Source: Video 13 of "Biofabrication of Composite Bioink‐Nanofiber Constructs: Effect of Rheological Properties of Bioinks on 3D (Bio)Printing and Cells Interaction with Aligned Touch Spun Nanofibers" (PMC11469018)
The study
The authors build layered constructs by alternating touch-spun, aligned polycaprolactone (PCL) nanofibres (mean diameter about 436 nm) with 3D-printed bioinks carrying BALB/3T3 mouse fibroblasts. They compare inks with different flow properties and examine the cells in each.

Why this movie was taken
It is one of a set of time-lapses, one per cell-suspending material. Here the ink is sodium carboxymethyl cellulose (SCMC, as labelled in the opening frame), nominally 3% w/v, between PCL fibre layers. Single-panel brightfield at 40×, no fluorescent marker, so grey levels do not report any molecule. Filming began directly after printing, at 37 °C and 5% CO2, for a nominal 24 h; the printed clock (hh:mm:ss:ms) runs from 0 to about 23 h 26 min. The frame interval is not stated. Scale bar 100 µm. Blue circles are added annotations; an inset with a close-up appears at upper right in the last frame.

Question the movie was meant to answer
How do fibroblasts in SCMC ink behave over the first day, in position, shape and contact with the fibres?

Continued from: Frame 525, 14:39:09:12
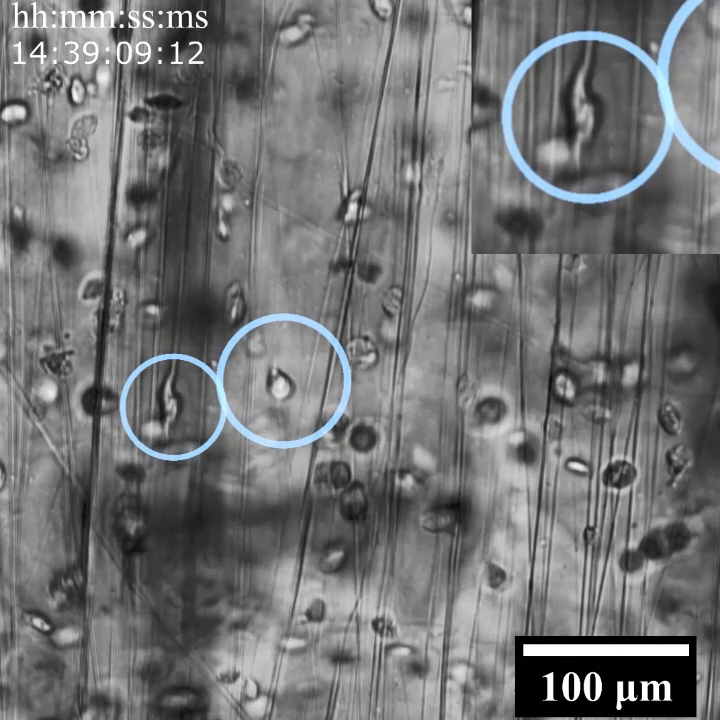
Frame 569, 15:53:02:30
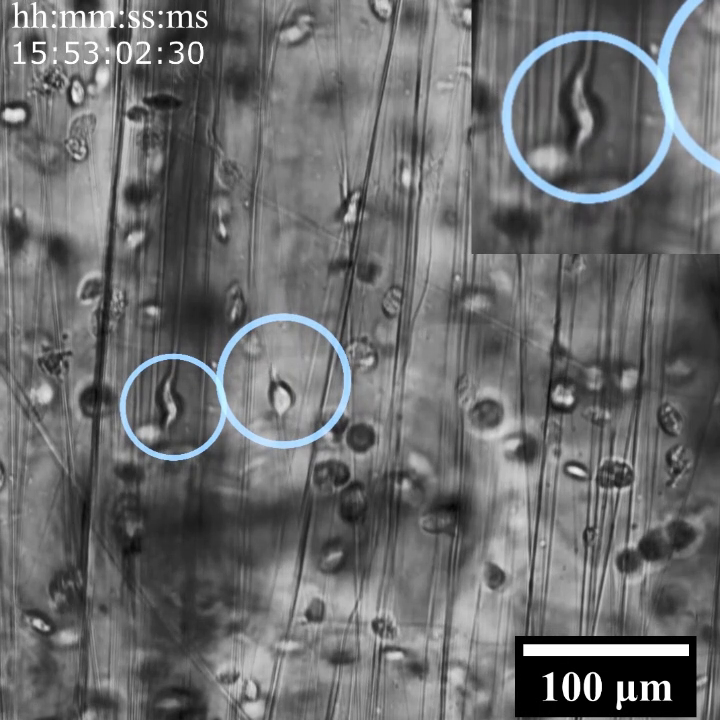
The second circled fibroblast is shuttling along the fibre direction, now with reversals less than an hour apart. It follows its new upper tip about 9 µm by 14:53, stretches into a spindle roughly 35 µm long at 15:06, then shortens as its body travels about 27 µm the other way by 15:40, near 0.7 µm/min. By 15:53 it has come back about 11 µm and again holds a fine upper process. The body followed the tip, so the switch I described last time was a real reversal, not just a cell tipping. Its upper turn lies near the pale neighbour, but the lower one has no obvious partner, so contact inhibition cannot explain every turn. Opposing fronts probably compete, with weak adhesions letting actomyosin pull in whichever end loses grip.

The enlarged cell stays put, its outline smoother, while the pale body below slips farther left, confirming they are separate. Most other cells stay rounded and creep slightly; a grainy round cell lying across the right-hand fibres widens without a clear furrow, so division isn't shown.

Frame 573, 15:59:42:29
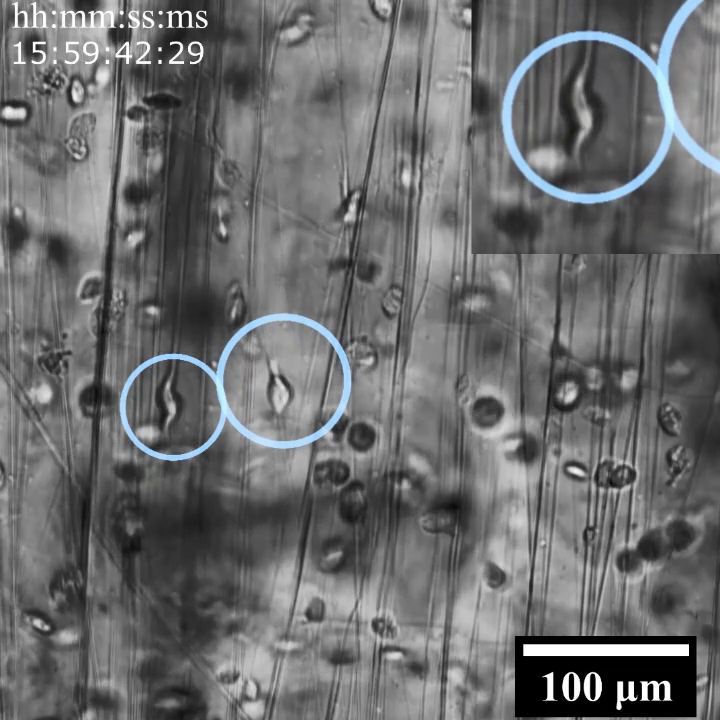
The second circled fibroblast is re-elongating toward its upper process, starting another leg of its back-and-forth travel. Over under seven minutes the body slims and moves about 3 µm that way, the upper process reaches perhaps 5 µm farther along the fibre direction, and the rounded lower end narrows to a point. Neighbours shift only about 1 µm, so this is probably actin-driven extension with new grip at the front, while the rear is still held. Part of the fine line may be fibre. The enlarged cell stays anchored; its lower tip is only slightly clearer.

Farther right, the widened, grainy cell resolves into two overlapping rounded bodies, each about 13–16 µm across, within the last three minutes or so. Late cleavage could produce this, which makes division more plausible than my last note allowed, but two stacked cells sliding apart or a large bleb would look similar. Lasting separation would favour division. A round cell above it also becomes a tilted oval, without spreading.

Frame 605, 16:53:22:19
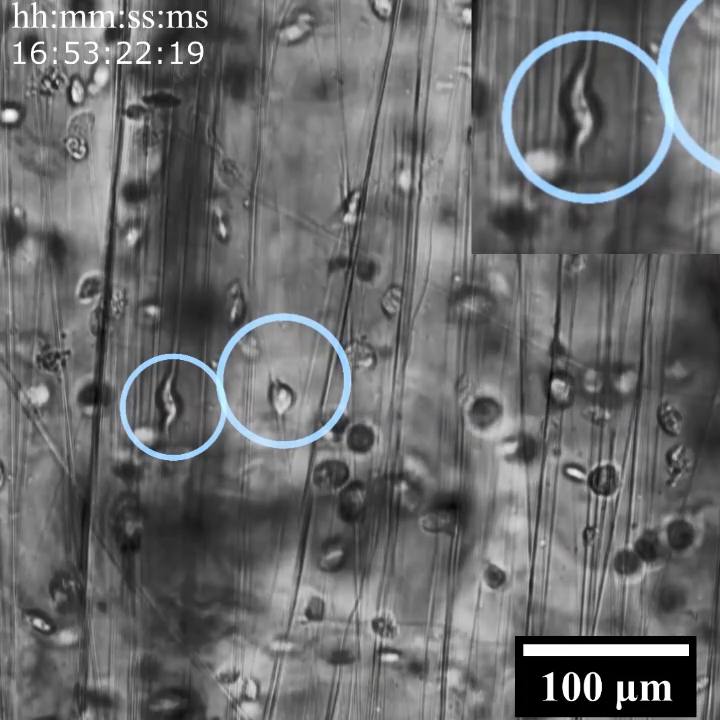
The second circled fibroblast makes another short excursion along the fibre direction and returns, with almost no net progress. It shortens by 16:06, drawing in the upper process I had read as starting a new upward leg; that forecast was wrong. The body then moves about 18 µm the other way by 16:20, becomes pale and ragged, stretches into a thin spindle by 16:33, and returns roughly 12 µm as a compact round cell by 16:47. It ends as a short teardrop. Neighbours shift only 1–3 µm, so drift is not the cause. Flattening would make it paler, as would a focus change. Probably it spreads, fails to hold its grip, and actomyosin pulls it in again.

The enlarged cell remains anchored and unchanged.

Farther right, the two overlapping bodies become one round body, about 18 µm across, by 16:33. The separation did not last, so division is now less likely than a withdrawn bleb or overlapping cells.

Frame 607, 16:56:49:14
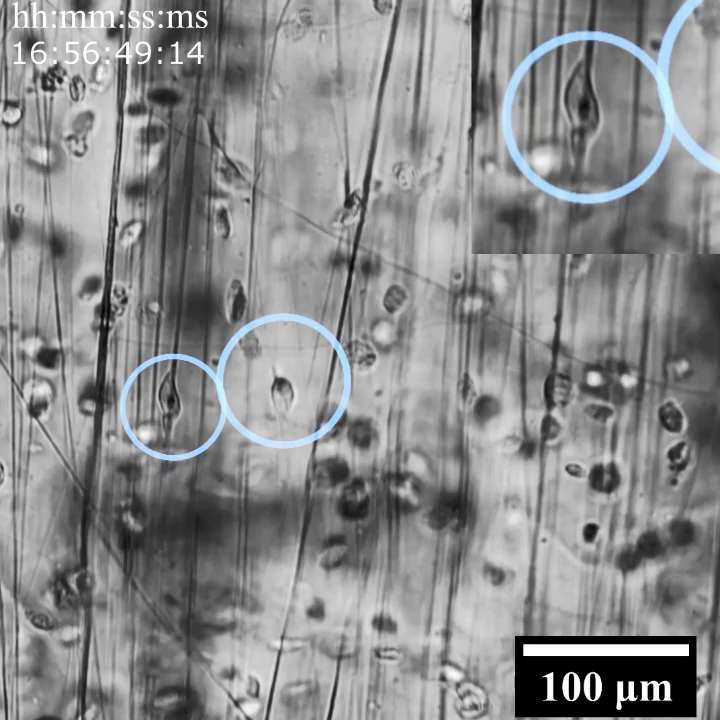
The fibroblasts show no clear new behaviour in these three and a half minutes. Cells across the field switch between bright and dark while fibres at another depth sharpen, so the focal plane has moved, and the changes in cell shape mostly reflect that.

The new plane helps with the enlarged cell, which keeps its place and its length of about 40 µm but now shows a smooth, fusiform body tapering at both ends along a fibre. Its earlier waviness was therefore probably at least partly optical, and I shouldn't have used it to infer slack. A spindle like this fits an anchored cell under actomyosin tension, though tension isn't measured here.

The second circled cell remains a short teardrop within a micrometre or two of its last position, pausing between excursions. Farther right, the round cells keep their places; the pale stripe across one may be a fibre, so it isn't evidence of cleavage. One crossing strand now runs nearly straight past many cells, making a stray fibre likelier than the cell process I considered earlier.

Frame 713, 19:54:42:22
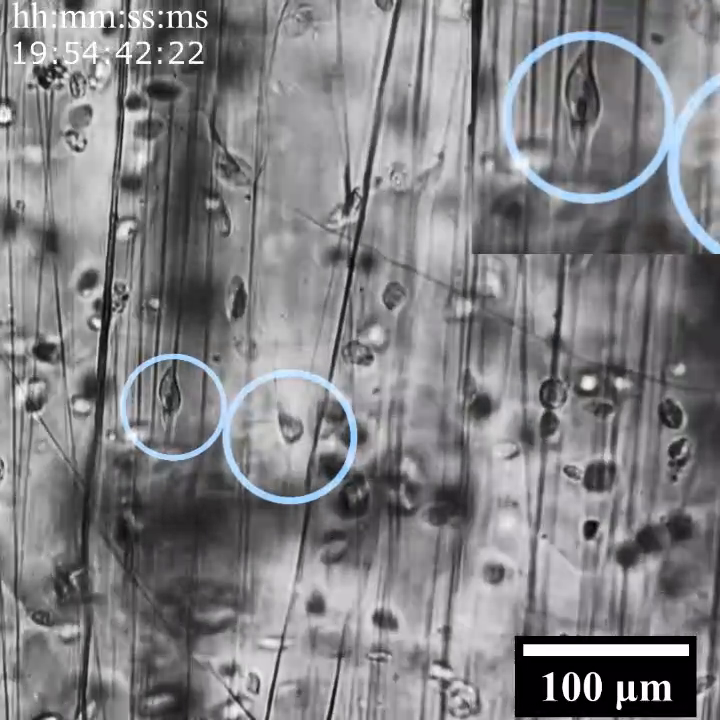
The second circled fibroblast is migrating along the fibre direction in stretch-and-contract cycles, now over a longer course. It becomes bipolar, about 50–55 µm long, by 17:27, and its upper process then broadens into a fan close to a pale neighbour. By 17:37 the body has been drawn about 20 µm up into that fan, near 3 µm/min, and by 17:54 it has come back as a round cell about 15 µm across. A firmly gripping front and actomyosin contraction would explain the speed, and the retreat beside a neighbour fits contact inhibition for this turn, though actual contact isn't proven.

The cell draws out again to nearly 60 µm and travels downward, ending compact beside the thick oblique fibre at 19:24, about 40 µm away at roughly 0.45 µm/min. It stretches once more and by 19:55 has returned about 20 µm as a teardrop. Rounding led to re-extension, not two daughters, so it probably reflects released adhesions rather than mitosis.

The enlarged cell stays anchored; the dark material in its body shifts only 2–3 µm and returns. Its pale neighbour slips farther left. Most cells remain rounded, so sustained fibre attachment is still uncommon after nearly 20 h.

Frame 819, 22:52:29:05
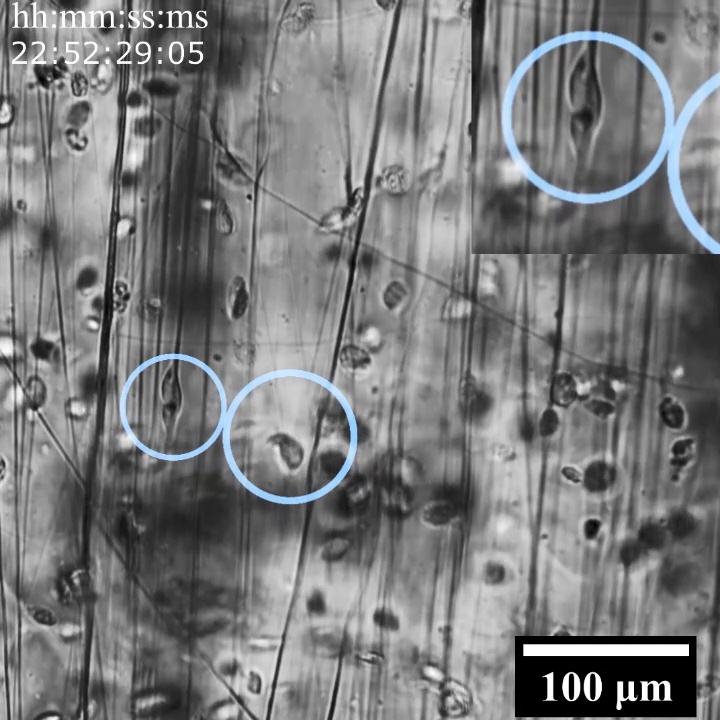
The second circled fibroblast makes two more up-and-down excursions along the fibres, then nearly stops travelling while its shape stays active. It stretches into a spindle and moves up about 10 µm by 20:25, then gathers into a compact body about 20 µm lower by 20:45. It stretches again, climbs about 11 µm by 21:12, and drops about 18 µm by 21:21 as a compact body close to the thick oblique fibre. From then on it wanders within about 10 µm, with a net change near 5 µm, as it alternates between teardrop, round and angular forms, ending broad and comma-shaped. Its hooked process now points obliquely, off the fibre axis, which suggests weaker contact guidance: actin still drives protrusion, but probably without enough fibre grip to translate the body.

The enlarged cell keeps its place and roughly 40 µm length. Its dark material sits about 4 µm lower above a narrowed waist, supporting an internal shift, perhaps of the nucleus, although focus has also changed.

Farther right, one round cell moves about 7 µm away from the cell below it, while other neighbours hold still. It doesn't elongate, so crawling isn't established.

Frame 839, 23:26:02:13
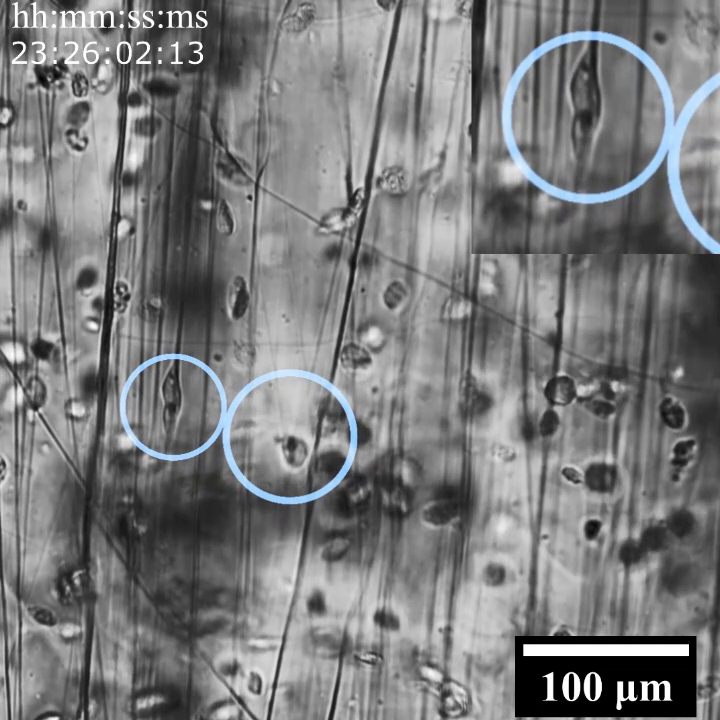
The second circled fibroblast ends the film still active but poorly anchored. It draws out a short lower tail and briefly realigns with the fibres as a teardrop by 23:09. It slips about 3–5 µm down them by 23:16, then returns about as far by 23:22, finishing as a rounded body about 18 µm across with a small upper-left tip. A dark, round body about 8 µm wide shows inside it from about 23:16; this could be the nucleus or a vacuole turning into view. Nearby cells barely move, so actin protrusion and actomyosin retraction probably drive these small shifts, with adhesions too weak to hold either direction.

The enlarged cell keeps its place and roughly 40 µm length. Its lower half fills out beneath a narrower waist, perhaps as nucleus or cytoplasm settles there. One spindle remains, so this isn't cleavage, and focus may contribute. Farther right, an angular cell becomes round without spreading.

After nearly a day, most cells remain rounded in SCMC. The two followed cells show that fibre-guided shape and movement are possible but uncommon, probably because the ink gives little grip and limits fibre access. Viability and adhesion weren't measured here.

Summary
Fibroblasts need adhesion to spread, polarise and crawl. SCMC has no integrin-binding sites, and crosslinked hyaluronan/carboxymethyl cellulose gels reduce 3T3 attachment [PMC9181059], so PCL fibres, probably coated with adsorbed proteins, are the likeliest grip. At first, cells were compact and suspended, and relaxing ink carried them past the fibres, roughly 70–95 µm in the first ten minutes, slowing strongly by about 2.3 h and to a creep after 4.5 h. Even so, a few cells spread early: one became a fibre-parallel spindle by 1:14, another flattened at about 2:37, and a third flattened after 3:31 and crawled at roughly 1.5 µm/min. One probably crawled past a neighbour at 5:56–6:29. At 6:49 the recording cut to another region, so no cell spans the day.

There, one cell elongated between about 7:50 and 9:17 to roughly 40 µm and held its place to the end. A second extended processes from about 7:26, recoiled just after 9:30, became bipolar again by 9:57, reaching about 60 µm, then retracted by 11:38. It then shuttled along the fibre direction, mostly at roughly 0.3–0.7 µm/min but near 3 µm/min in one burst at 17:31–17:37, repeatedly stretching and gathering up, which suggests actin-driven protrusion, actomyosin retraction and unstable grip. Its excursions shrank after about 21:20, and it ended rounded. Most cells stayed round or oval throughout.

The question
The movie answers this partly. In position, cells first drift with the ink (0:00 to about 4:30), then mostly creep; a minority move independently, in both regions. In shape, most remain rounded, as 0:00, 9:47 and 23:26 show across the two regions. In contact, the enlarged cell is the best case: it stays elongated along a fibre from 9:47 to 23:26 while neighbours drift. The second cell shows fibre-aligned shape and reversible movement (9:47, 11:38, 15:59), ending rounded at 23:26. Several early spreading cells in the first region were broad and did not follow the fibres, so their support is unknown. Contact is inferred from projection. The circled cells were selected, the region changed, and viability wasn't measured, so this film can't give an attachment rate or rank SCMC against other inks.

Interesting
1. Neighbouring cells behaved differently: one stayed anchored while the other reversed repeatedly, sometimes within an hour. Local protein coating or fibre access could set adhesion strength. I am confident of the motion, not the cause. Fibronectin-coated fibres, paxillin imaging and integrin blocking would test it.

2. Some rounded cells changed outline within minutes without spreading. One was two-lobed at about 10:00 and compact by 10:20; a different, grainy cell showed two overlapping bodies at 15:59 and one by 16:33. This could be cortical contraction, blebbing or overlapping cells. Confidence is low to moderate. Confocal stacks with membrane and actin labels, with and without blebbistatin, plus a viability dye, would separate these.

3. I could confirm no division in the two cells followed through the second region, about 16.6 h. That is too few cells and too short a time to infer arrest, but poor anchorage may hold cells out of the cycle, since normal cells need integrin-mediated adhesion to complete G1 and cytokinesis [PMC3741384]. Confidence is low, because blur and the scene cut could hide divisions, and death or stress is possible. EdU or FUCCI reporters with viability staining, comparing suspended and fibre-bound cells, would test it.

